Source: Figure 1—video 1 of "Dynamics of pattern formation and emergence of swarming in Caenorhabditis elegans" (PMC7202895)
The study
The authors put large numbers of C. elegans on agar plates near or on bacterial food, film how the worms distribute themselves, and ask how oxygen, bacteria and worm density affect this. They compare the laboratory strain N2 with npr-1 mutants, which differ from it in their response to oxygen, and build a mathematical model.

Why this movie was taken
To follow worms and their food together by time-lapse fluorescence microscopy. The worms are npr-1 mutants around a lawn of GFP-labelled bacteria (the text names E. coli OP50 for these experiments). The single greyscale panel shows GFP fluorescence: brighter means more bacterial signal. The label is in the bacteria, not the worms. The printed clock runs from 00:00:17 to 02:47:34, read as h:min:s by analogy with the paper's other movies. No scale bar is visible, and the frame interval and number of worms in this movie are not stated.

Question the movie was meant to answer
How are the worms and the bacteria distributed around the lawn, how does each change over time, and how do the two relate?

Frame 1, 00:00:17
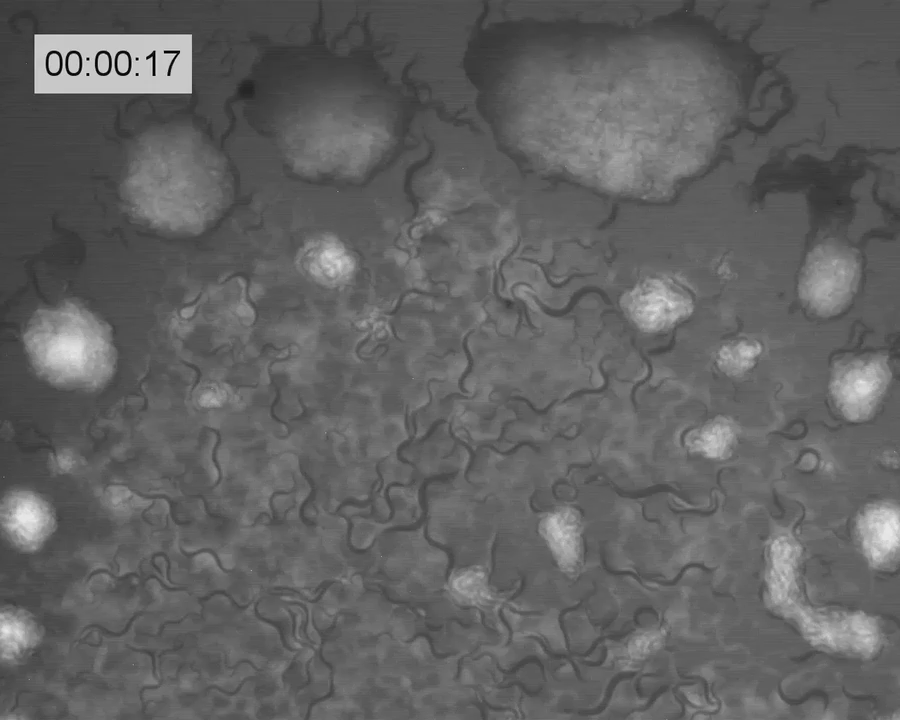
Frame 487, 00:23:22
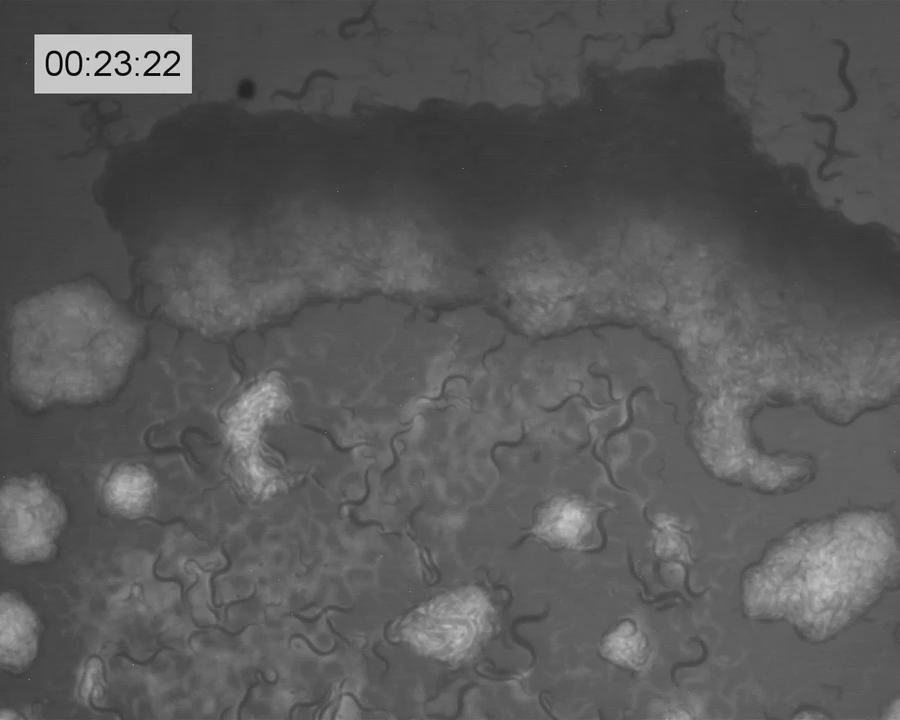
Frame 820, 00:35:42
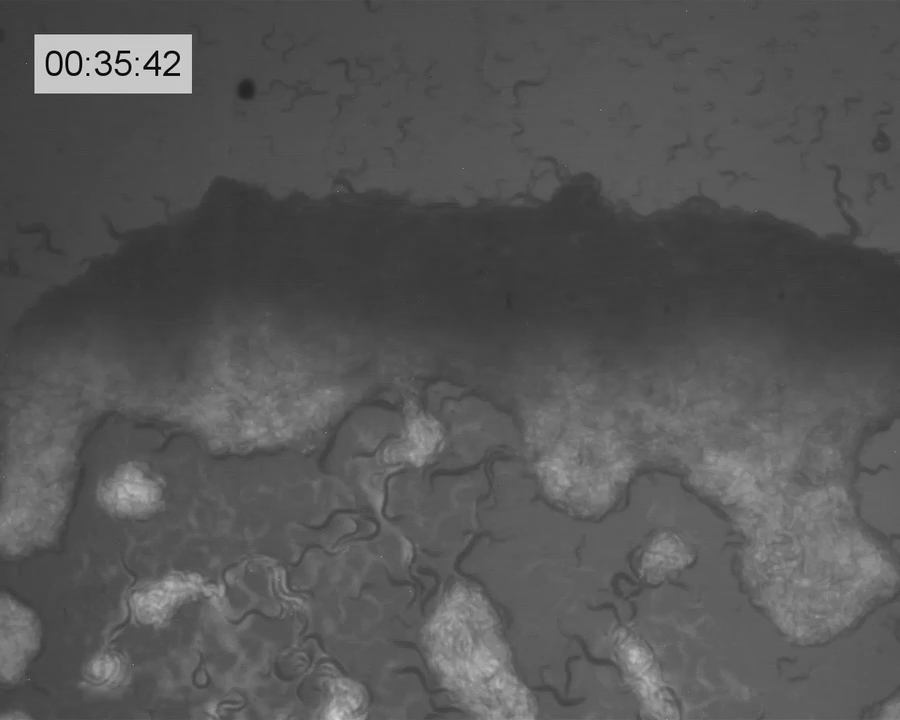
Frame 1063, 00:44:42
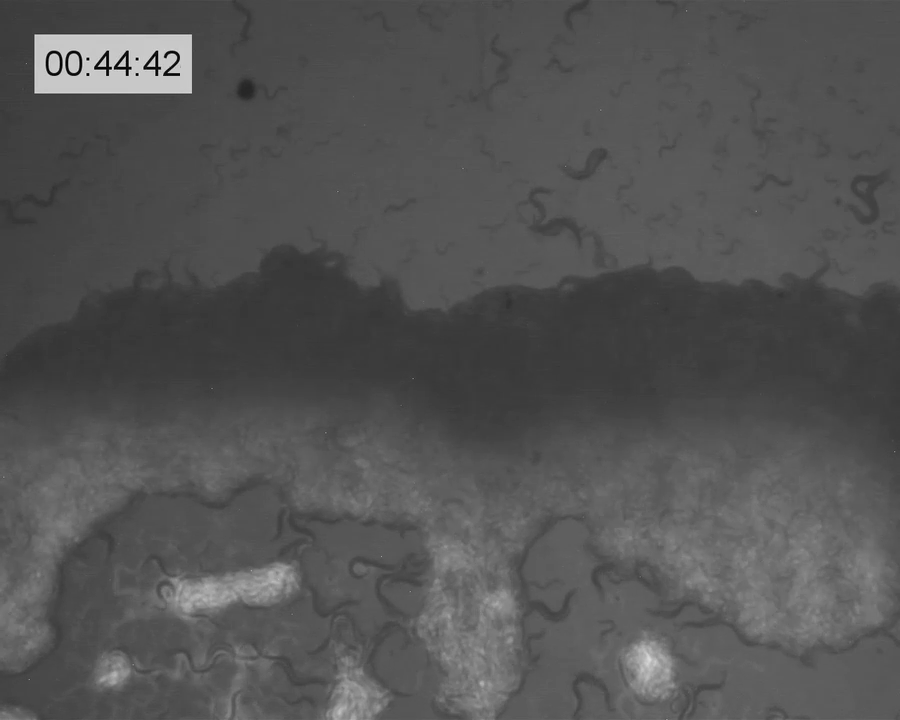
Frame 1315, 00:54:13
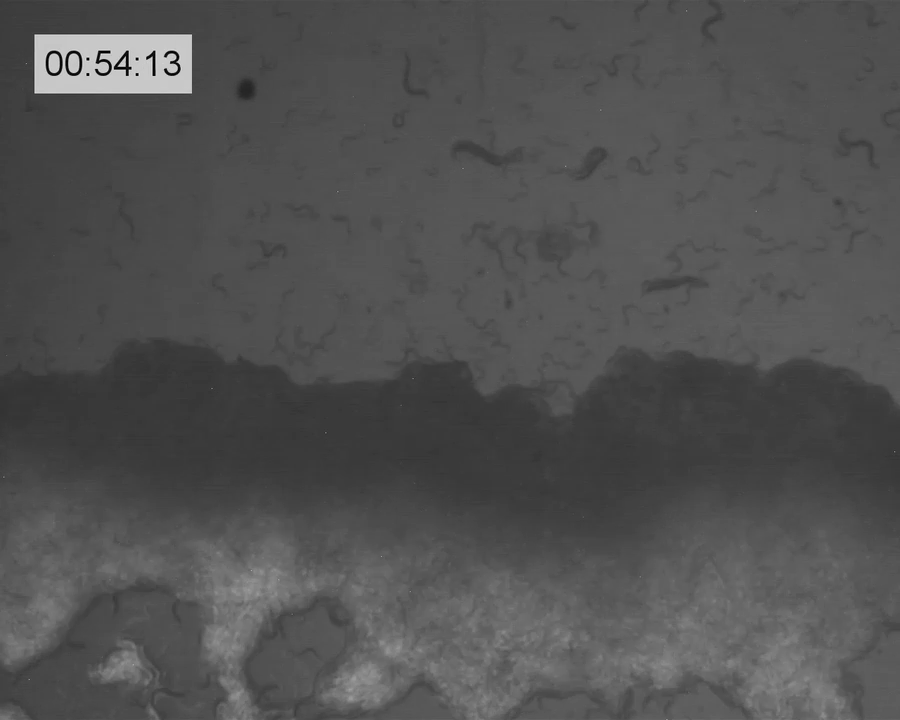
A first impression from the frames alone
Evenly labelled clusters stay put while masses with a one-sided GFP gradient travel. Seen: the large round cluster at the left, and a smaller one below it, keep almost the same place for over 20 min. They grow or dim fairly evenly and develop no clear GFP-poor side. Over the same period the masses with a GFP-rich and a GFP-poor side extend, fuse and move. Later satellites also mostly wait until the front reaches them. Inference: a cluster may need internal asymmetry in food to become motile, so the stationary clusters act as a control within the movie. Size is a competing explanation, because graded masses are generally larger, and position beside food-poor ground is another.

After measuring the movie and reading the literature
One even worm cluster stays while lopsided masses advance
One round worm cluster with evenly spread bacteria held its place for about 22 minutes while three bigger or neighbouring masses with food on one side advanced, a contrast the source paper already describes in general terms, but a third of the other evenly labelled clusters drifted, so evenness alone does not predict staying still.

The first reader saw round, evenly labelled worm clusters stay put while masses with one GFP-rich and one GFP-poor side travelled, and proposed that food asymmetry inside a cluster is needed for motion.

The general claim did not survive the one test that could be run in numbers. Among 39 tracks of small, near-even clusters, 13 moved faster than 2 px/min. Neither asymmetry, area, distance to the dark mass nor distance to a neighbour predicted speed, and only 14 of 39 moved towards their brighter side. Asymmetry varied little in this set, so the result is a weak negative, but 'even' plainly does not mean 'stationary'. A test that adds or removes food on one side cannot be run on a movie.

The narrower observation holds for the one cluster that can be measured. The large left cluster kept its centroid to 2.4 px rms for 17 min, on a field shown to be fixed by a dust spot. It widened and dimmed evenly; a linear gradient explained 10-12% of its intensity variation, against 77-89% in three graded masses. It moved when the front reached it. The second cluster is cut by the frame edge. All three graded masses later advanced at 5-11 px/min.

Size is confounded: two masses are 4-6 times larger than the still cluster. In the only size-matched pair, the graded body's rear moved 17 px and its front 5 px before fusion, while the even cluster only expanded. That leans towards asymmetry, but its outlined centroid moved only about 4 px. Against it, another strongly graded mass was nearly still until a satellite bridge formed. The food-poor side seems to arise partly when worms carrying little GFP join from bare ground, which is an inference from stills.

In the N2 movie a graded front also sweeps over satellites, but most of those move.

The source paper already says that small clusters have symmetric GFP and no gradient, marks two in a figure that appears to be this movie, says the large aggregate becomes motile after a gradient forms, and plots small-aggregate velocities with bursts. Earlier work ties cluster motion to local food depletion. What remains is one weak matched pair and a negative correlation test. Cause is untested, and 'control within the movie' overstates a single cluster.

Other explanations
1. Size or worm number sets both gradient and persistent travel. For: M1 and M2 are 4-6 times A's area; the decay-length argument makes size the cause of the gradient. Against: M3 is near A's size and graded; area does not predict speed among 39 small tracks. About 50% as a major contributor.
2. History and position: worms from bare ground form the food-poor rear. For: at frame 1 M3 is a bright blob with a dark, GFP-free clump attached, and the even cluster at (180,180) became graded on joining M1. Against: A also borders bare ground and had a dark clump near it, yet stayed even. About 40% for how asymmetry arises.
3. Contact and fusion drive the visible travel. For: M1 starts as a bridge forms; A shifts only near contact. Against: M3's rear moves before fusion; gap to nearest bright neighbour does not predict satellite speed (pooled rho -0.02). About 45% as contributor to early travel.
4. Artefact (drift, repeated frames, threshold). Dust fixed, clock read, background beside A stable at 74-77 after about 8 min. Under 3% for A's stationarity; much of A's measured area growth is threshold-dependent.

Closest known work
PMC7202895 (source, opened): nearest. Same contrast of even small clusters and a graded motile swarm, and the same inference that the gradient starts motility; it does not separate asymmetry from size. PMC6522220 (Ding 2019, passages opened): npr-1 clusters are stable, then move as local food runs out, with a model; no within-cluster bacterial label in the passages read. PMC12665682 (2025 review, passages opened): cites both lines; no asymmetry test in those passages. Left as new: one weak size-matched pair, and the negative result that weak asymmetry did not predict satellite speed.

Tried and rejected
Automatic outlines of graded masses failed because their mid-zone matches background grey; replaced by manual outlines and edge registration. Front rim tracking jumped after fusion and was not used; the first M3 rear slope (3.8 px/min) had missing or wrong picks. A's asymmetry under the changing threshold was noisy, so fixed outlines were used. 'A's area doubled' was dropped as partly a threshold effect. 'M3 refutes the claim' was dropped after registration showed its rear advancing. Predictors tested and found empty for satellite speed: asymmetry, area, distance to dark mass, neighbour gap.

